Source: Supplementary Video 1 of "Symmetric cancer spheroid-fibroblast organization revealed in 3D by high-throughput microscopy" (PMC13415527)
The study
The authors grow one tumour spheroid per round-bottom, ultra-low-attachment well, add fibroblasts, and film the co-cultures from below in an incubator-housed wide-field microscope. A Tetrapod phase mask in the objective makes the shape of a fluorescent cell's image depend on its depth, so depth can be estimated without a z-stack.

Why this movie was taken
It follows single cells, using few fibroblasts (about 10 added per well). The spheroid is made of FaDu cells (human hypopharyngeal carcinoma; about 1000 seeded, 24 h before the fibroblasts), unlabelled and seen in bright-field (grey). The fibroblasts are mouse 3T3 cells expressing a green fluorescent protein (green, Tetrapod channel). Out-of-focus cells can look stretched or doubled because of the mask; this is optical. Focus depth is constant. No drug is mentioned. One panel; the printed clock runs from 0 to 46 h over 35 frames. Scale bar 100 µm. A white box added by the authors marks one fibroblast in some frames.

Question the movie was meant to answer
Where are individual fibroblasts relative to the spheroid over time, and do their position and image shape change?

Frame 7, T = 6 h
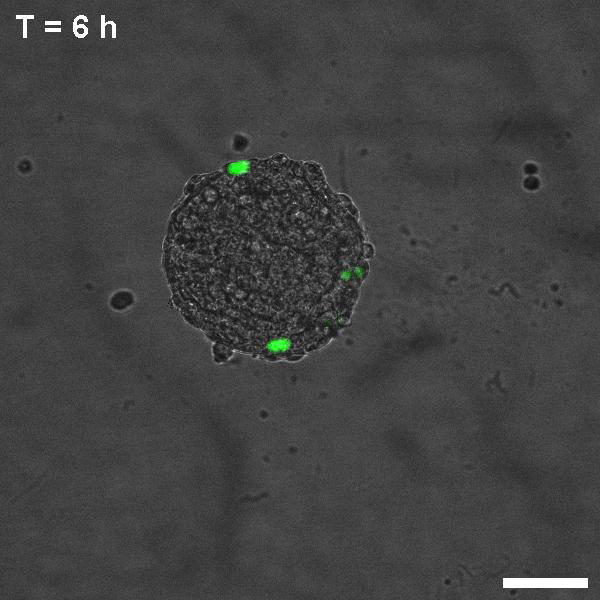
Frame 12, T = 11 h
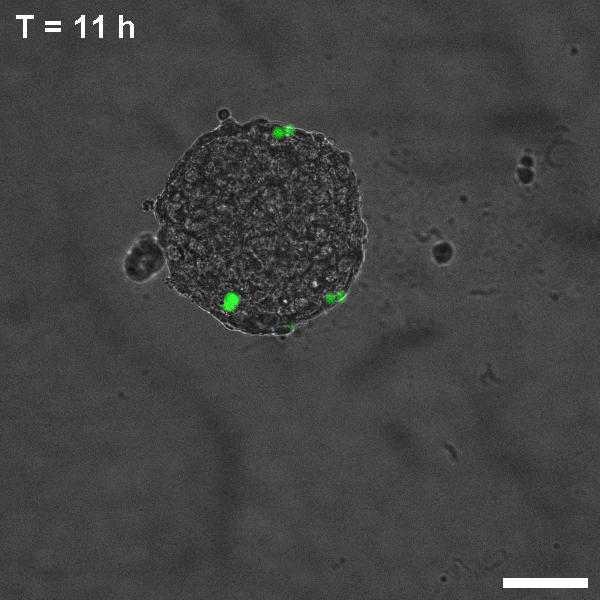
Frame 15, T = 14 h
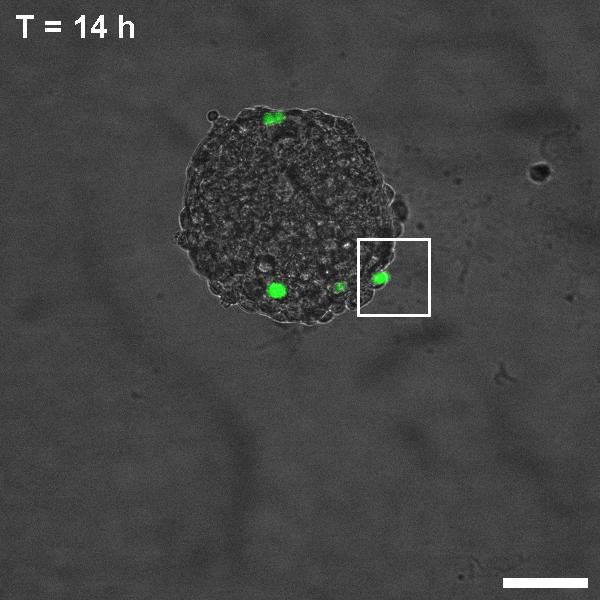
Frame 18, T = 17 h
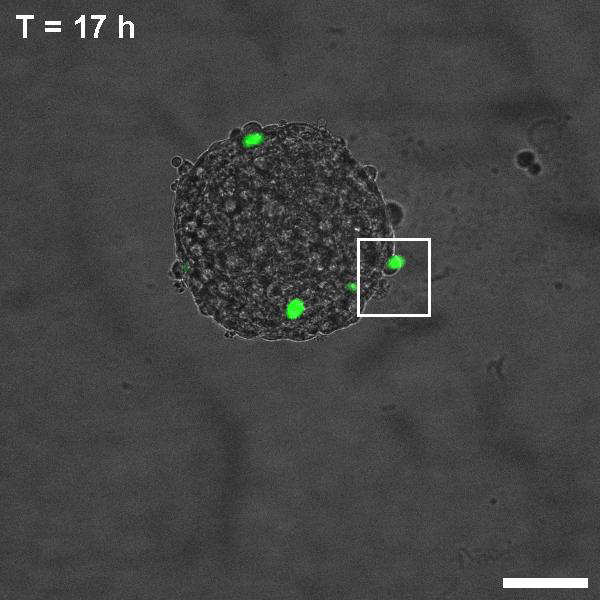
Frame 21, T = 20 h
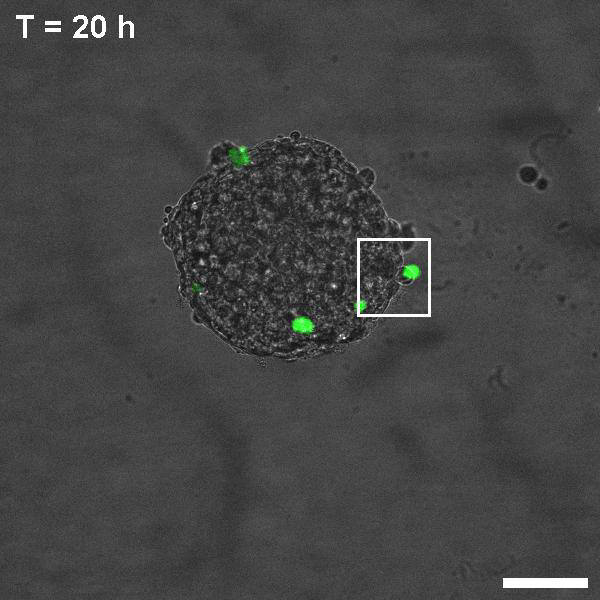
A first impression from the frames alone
Expanding tumour margin appears to outgrow most attached fibroblasts, while the boxed one stays at the rim. Seen: the oval fibroblast and the one across lie near the rim at 6 h and stay roughly 95-115 µm from the tumour centre to the end. The tumour radius meanwhile rises from about 120 to 155-160 µm, leaving them roughly 45-60 µm inside the outline. The faint fibroblast shows the same trend until it is lost. The boxed fibroblast instead stays at the rim as it moves outward. Established knowledge: proliferation in spheroids is often concentrated in outer layers. Inference: cells fixed to a uniformly swelling surface should be carried outward in proportion, so outer FaDu cells may be growing past or over the fibroblasts. That would be burial by the host tissue rather than fibroblast invasion, and could make position-based assays overcall infiltration. Alternatively, these cells sit on the underside, below the widening equator. The oval cell's persistently compact image under fixed focus would allow that.

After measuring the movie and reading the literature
Tumour edge outgrows one clearly tracked fibroblast
As a tumour ball grew by about a fifth in radius, one of five tracked fibroblasts clearly kept its distance from the centre while the edge moved past it, two others first shifted inward and then lagged, and two were carried outward; so growth may add to apparent invasion, but the cause was not tested.

The cause is untested: there is no 3D surface, growth block, bead or fixed-cell control, and depth after 15 h is inferred from image shape.

What is seen is narrower than first described. The tumour radius stays near 120 um for six hours, reaches 130 um at 15 h and 161 um at 46 h. Five fibroblasts can be followed from 15 h. One, the bright oval, plainly falls behind: its distance from the centre is 86 then 90 um, while its depth inside the outline rises from 39 to 64 um. Two others gain depth in part by moving inward. The cell across steps in from 133 to 107 um between 21 and 32 h, and after 24 h its lag is not clear; the faint one steps in from 123 to 101 um between 18 and 26 h and then holds. Two are carried outward: the boxed cell, which still ends 20 um inside, and a fifth cell that keeps a constant 30 um depth. Distances between pairs of cells, which need no centre, agree: oval to across grew 3% while the radius grew 22%.

The oval is probably inside the tumour. If exposed on the underside it would sit about 30 um above the well floor at 46 h, lower than about 54 um at 2-5 h, when its image was still a horizontal doublet. Instead its image is compact, 5-6 um wide against 11-12 um for cells that have just landed or are still free. This relies on the stated constant focus. The same argument could not be applied fairly to the across and faint cells.

The fibroblasts turn together with the spheroid, but equally so at 15-20 h and later, even for the boxed rim cell. This shows attachment, not burial.

My reading for the oval is a short active entry, about 15 um before 15 h as the authors' climb-and-penetrate account predicts, followed by growth of tissue outside it (about 60%). For a majority of the five cells I give about 30%. Movie 2 shows the same direction as a population average (1 of 1 movie): mean depth 27 to 78 um although mean distance from centre rises. Dimming, debris and lack of single-cluster tracks weaken it.

The paper plots these cells only to 15 h on a fixed sphere. Its ponatinib data combine less growth with less climbing and cannot separate the causes. Internalisation of inert microspheres in growing spheroids is known. What is left as new is one tracked live fibroblast overtaken by the margin: a modest new case, and a reason to compare depth with tumour growth before calling it invasion.

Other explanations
1. Active inward movement (authors' view; about 25% for the oval after 15 h, about 50% for across and faint). For: oval inward about 15 um before 15 h; inward steps of across (133->107 um, 21-32 h) and faint (123->101 um, 18-26 h). Against for the oval: d flat afterwards. Crawling that just cancels swelling is not excluded. 
2. Exposed on the underside: about 8% for the oval (shape argument). Not excluded for across (elongated or split at 32-40 h) or faint (too weak for a fair width); they would need |z| of 97-117 um from the mid-plane and I could not test that. 
3. Roll about a horizontal axis: about 10%. It could explain part of the across and faint shifts; not measured. 
4. Adhesion-driven envelopment by cancer cells: about 15%, overlapping with burial; known end state in another co-culture (PMC12731055). Untested. 
5. Uniform swelling with passenger cells: fits the fifth cell and, after 24 h, the boxed cell and (within error) across; rejected in projection for oval and faint. 
6. Centring or segmentation artefact: rejected by pair distances and by the two cells that are carried outward under the same measurement.

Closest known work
PMC7455028 (opened, passages): models the Dorie et al. experiments in which inert microspheres and labelled tumour cells on spheroids are internalised by tissue flow driven by peripheral proliferation and central loss. Same: objects from the surface end up inside a growing spheroid without needing motility. Differs: beads or tumour cells, and motion toward the centre, whereas the oval holds its radius. The Dorie papers were seen only as cited there. Left as new: a single live fibroblast (1 of 5) falling behind the margin in FaDu-3T3 co-culture. 
PMC12731055 (opened, passages): fibroblast core with cancer cells outside in co-cultured spheroids; no tracking. 
PMC3925315 (abstract only): adhesion sorting. 
PMC6832590 (abstract only): FaDu with MeWo cells. 
PMC13415527 (source): climbing and penetration read as active.

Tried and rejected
Nearest-neighbour linking swapped identities; tracks re-made. First widths of early free cells used wrong positions; repeated. Rigid turning as a sign of burial: withdrawn, because it is equally tight at 15-20 h. 'Three of five outgrown': narrowed to one clear case after the 24-46 h slopes and inward steps were examined. Centring error: rejected by pair distances. Ponatinib figures as a growth-block control: inconclusive. Searches for fibroblast burial by spheroid growth found no direct precedent.

